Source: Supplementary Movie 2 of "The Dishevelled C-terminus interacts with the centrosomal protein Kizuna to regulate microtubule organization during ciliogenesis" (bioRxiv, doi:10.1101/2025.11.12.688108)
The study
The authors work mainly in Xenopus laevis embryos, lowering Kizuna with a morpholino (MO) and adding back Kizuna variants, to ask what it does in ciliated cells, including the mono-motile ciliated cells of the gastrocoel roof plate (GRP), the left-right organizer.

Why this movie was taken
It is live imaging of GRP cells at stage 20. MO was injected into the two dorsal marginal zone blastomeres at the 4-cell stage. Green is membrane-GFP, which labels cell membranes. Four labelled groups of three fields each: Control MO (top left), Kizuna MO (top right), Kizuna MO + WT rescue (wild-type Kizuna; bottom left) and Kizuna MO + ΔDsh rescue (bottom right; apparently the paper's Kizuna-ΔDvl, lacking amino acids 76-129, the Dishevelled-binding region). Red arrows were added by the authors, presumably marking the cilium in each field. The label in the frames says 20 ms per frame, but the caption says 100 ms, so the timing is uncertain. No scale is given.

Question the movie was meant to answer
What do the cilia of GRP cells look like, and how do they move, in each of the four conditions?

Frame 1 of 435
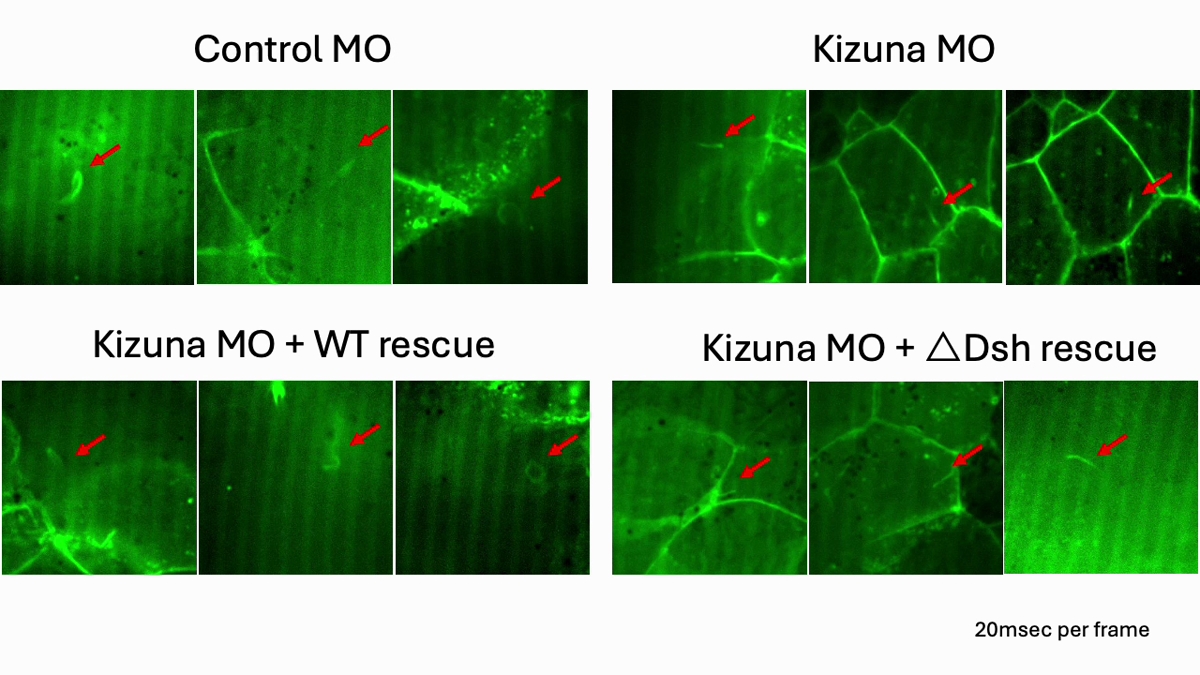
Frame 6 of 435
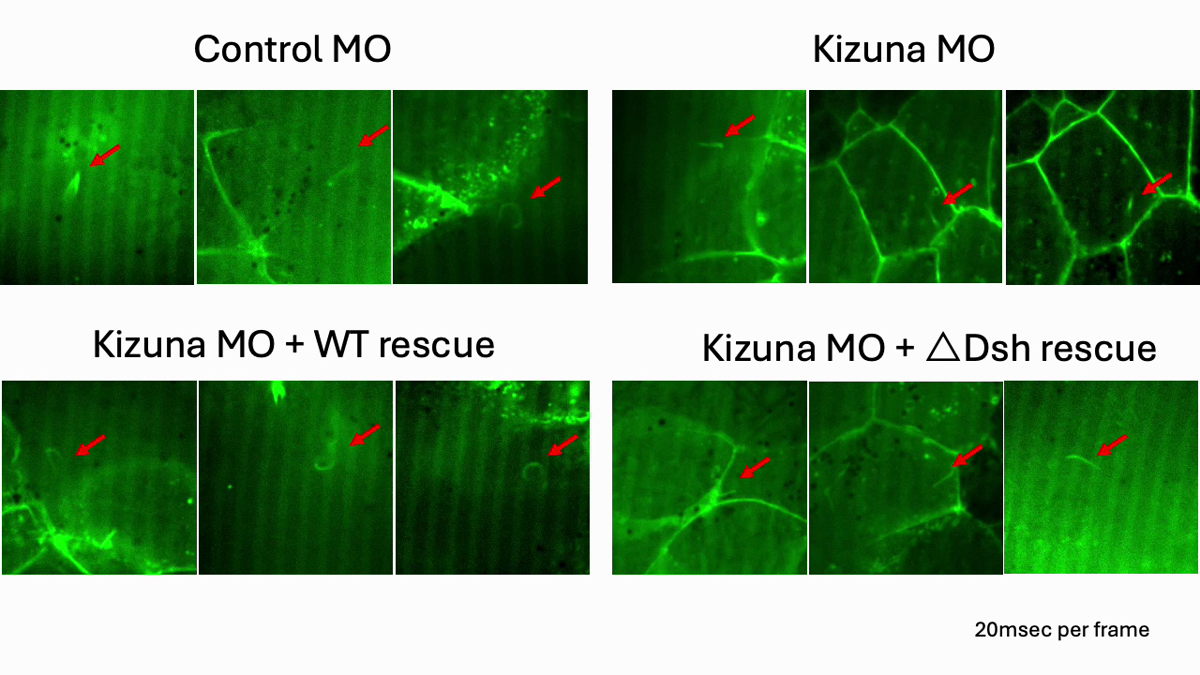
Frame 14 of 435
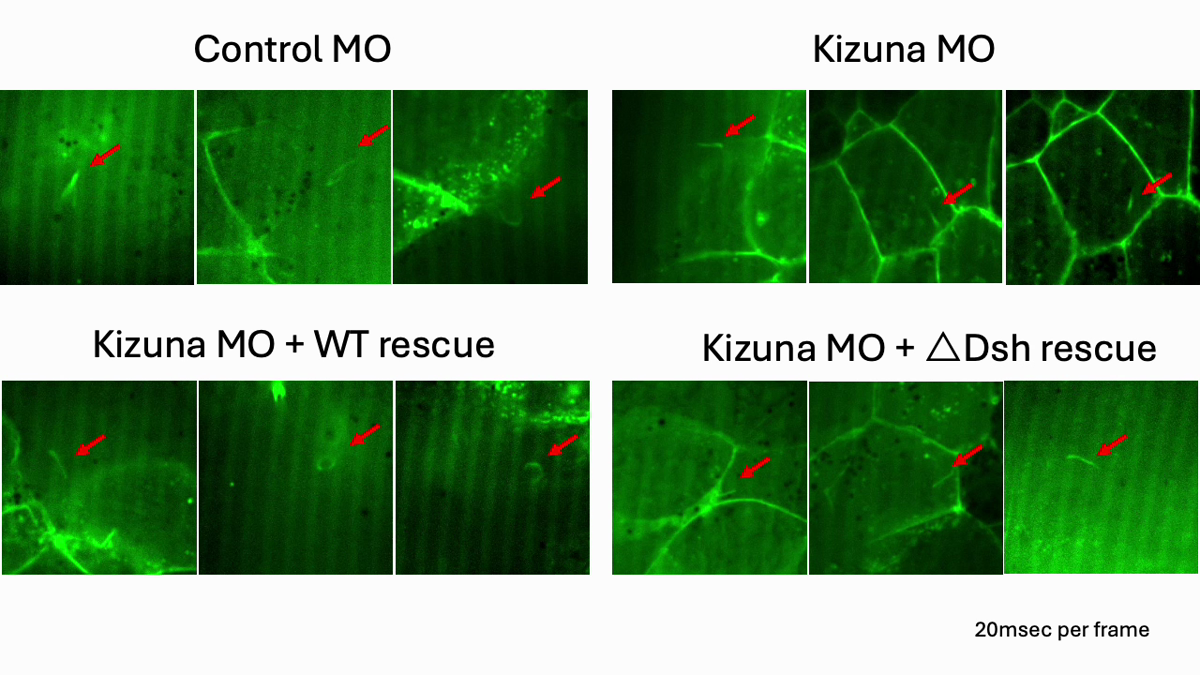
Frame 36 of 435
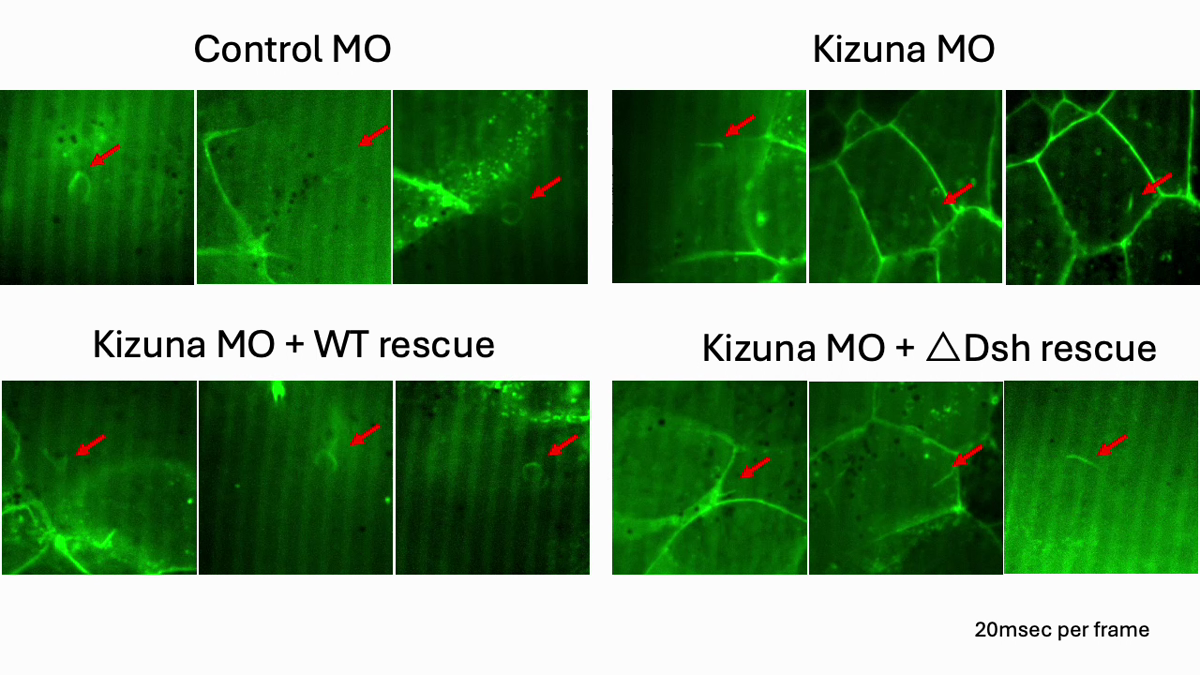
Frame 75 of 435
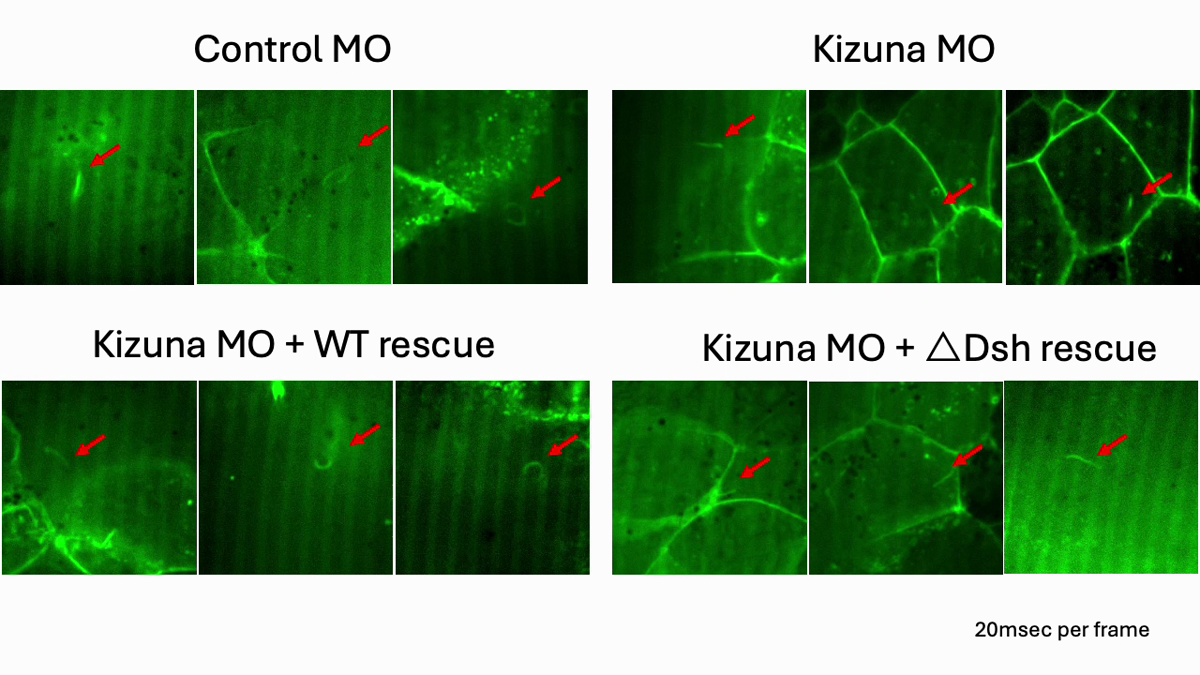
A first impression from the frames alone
Loss of Dishevelled-binding Kizuna goes with arrested cilia rather than beating but misdirected ones. In the frames, all six depleted or ΔDsh cilia keep their line while control and wild-type-rescue cilia change between hooks, loops and rods. From established work, losing planar polarity input usually misplaces or mistilts motile cilia that can still beat. A near-complete stop therefore does not fit a simple polarity defect. Inference: the Kizuna-Dishevelled link may act on basal body docking, on delivery or assembly of the motility machinery, or on specification of motile rather than non-motile GRP cilia.

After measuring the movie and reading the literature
Cilia without Dishevelled-binding Kizuna stand still
In six of six marked fields (probably five cells) from frog embryos lacking the centrosome protein Kizuna, or given a form that cannot bind Dishevelled, the left-right-organizer cilium shows no beating, while all six control and rescued cilia sweep continually; why they stand still is untested.

Cilia of the frog left-right organizer rotate to drive leftward flow. The movie compares them in control, Kizuna-depleted, wild-type-rescued and deltaDsh-rescued embryos.

What decides the cause was not tested: there is no motor stain, axoneme microscopy, fast imaging or length-matched comparison here, and I found none in the paper. What follows establishes stillness, not mechanism.

The observation holds. The file contains about 102 real exposures, each shown four or five times. In six of six control and wild-type-rescue fields the cilium keeps changing between fans, hooks and rings; in six of six Kizuna MO and deltaDsh fields it keeps one thin line. Median shape correlation between distant exposures is 0.25-0.44 against 0.76-0.97. Static border inflates four of the still values; the two border-free ones, K1 and D3, are the lowest and show a slight sway. In the change map the margin is narrow for the weakest moving field (1.8 against 1.5 in K1). Movement below a pixel is not excluded. Two Kizuna MO fields look like one cell imaged twice, so the still set is probably five cells.

The paper's other movie agrees. Seven of seven skin multiciliated tufts in Kizuna MO and deltaDsh stand still (0.86-0.97), and three control or rescued tufts change (0.37-0.55, partly because the tissue moves). There is one field per condition. This makes chance sampling of normally immotile lateral cells less likely, without excluding it.

A pure polarity fault should leave beating cilia, so the first reader's contrast is sound for the cells shown. The proposed causes are less so. Docking is stated unaffected in multiciliated cells and is untested in the organizer. A motility-machinery fault is plausible. Stunting is about equally plausible: the authors report roughly half-length cilia. DeltaDsh cilia in this movie are not clearly shorter than controls, but that measurement is weak. DeltaDsh also fails to reach basal bodies, so lost Dishevelled binding cannot be separated from lost Kizuna at the base.

The authors report impaired coordinated motility in multiciliated cells but cite this movie only for length; organizer arrest is shown, not stated or measured. The nearest known case is Pa2G4, whose loss shortens organizer cilia and arrests multicilia; PCM1 loss also harms motility. What is left as new is direct sight of standing organizer cilia for Kizuna, not restored by deltaDsh: a new case of a known kind. Figures 1, 4, 5, S1, S4 and S5 were not opened.

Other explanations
1) Stunted or delayed growth: axonemes too short or immature to beat. For: about 50% length in Fig 2b, short K2/K3. Against: D1-D3 not clearly shorter here (weak measure); MCCs at stage 30 also still. Probability 0.4.
2) Normally immotile lateral (sensory) cells or selected examples. For: few fields, one probably duplicated; K2, K3, D1, D2 focus on cell borders, several moving ones above them; Fig S2e shows fewer cilia in part of the morphant midline. Against: 7 of 7 MCC tufts still; WT rescue moves. Position in the GRP cannot be tested from the crops. Probability 0.12 as sole cause.
3) Beat hidden by frame rate, small amplitude or viewing axis. Against: identical sampling shows fans in controls and still lines are unblurred. Vibration below about 1 px is not excluded. Probability 0.05.
4) Pure polarity/tilt defect. Against: a misdirected beat would still move. Probability 0.02.
5) Docking failure: docking stated unaffected in MCCs; untested in GRP.
6) Motile-to-sensory fate switch: untested.
7) Sick tissue or MO toxicity: WT rescue argues against; puncta turnover was uninformative.

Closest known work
Nearest, PMC11535434 (passages read): Pa2G4 knockdown in Xenopus gives short, mispositioned GRP cilia, disturbed dand5, and MCC cilia from immotile to slow with missing central pair. Same: short GRP cilia with arrested MCC cilia. Differs: other protein, actin/Rac1 and docking defects; GRP beating not measured in the passages read. Left as new: standing GRP monocilia seen directly, for Kizuna, not restored by deltaDsh.
PMC9998092 (passages read): Pcm1 loss gives axoneme defects, slow uncoordinated beating and reduced motility proteins. Differs: mouse, satellites, not full arrest.
PMC12633728 (passages read): Cfap298/kurly, dynein preassembly with motility loss; polarity loss in zebrafish and frog but not in the mouse allele. Differs: assembly factor, no Kizuna.
PMC4827067 (passages read): Prickle3/Wtip loss in GRP gives short misplaced cilia and reduced gamma-tubulin; motility not reported in the passages read.
PMC5608511 (passages read): Notch/Her12 shifts motile/immotile ratio in zebrafish; supports the fate rival.
PMC3772795 (searched): Wnt11b in Xenopus laterality; the terms hit only its references.
PMC7817014 (abstract only): Cfap53 mutant node cilia immotile.
PMC5664127 (abstract opening only): KIZ in rod-cone dystrophy.

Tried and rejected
Frequency analysis: no trustworthy peak (about 102 exposures, blur, uncertain timing). First exposure split (140 groups) was wrong and redone. Puncta turnover as a life sign was uninformative: equally stable in C2, W1, W2. Skeleton length is unreliable for moving cilia and near borders or arrows; rough comparison only. Translation-only match of K2 and K3 was weak (0.44), affine better (0.62). The title claim 'not just shorten' was dropped because length and arrest cannot be separated here.

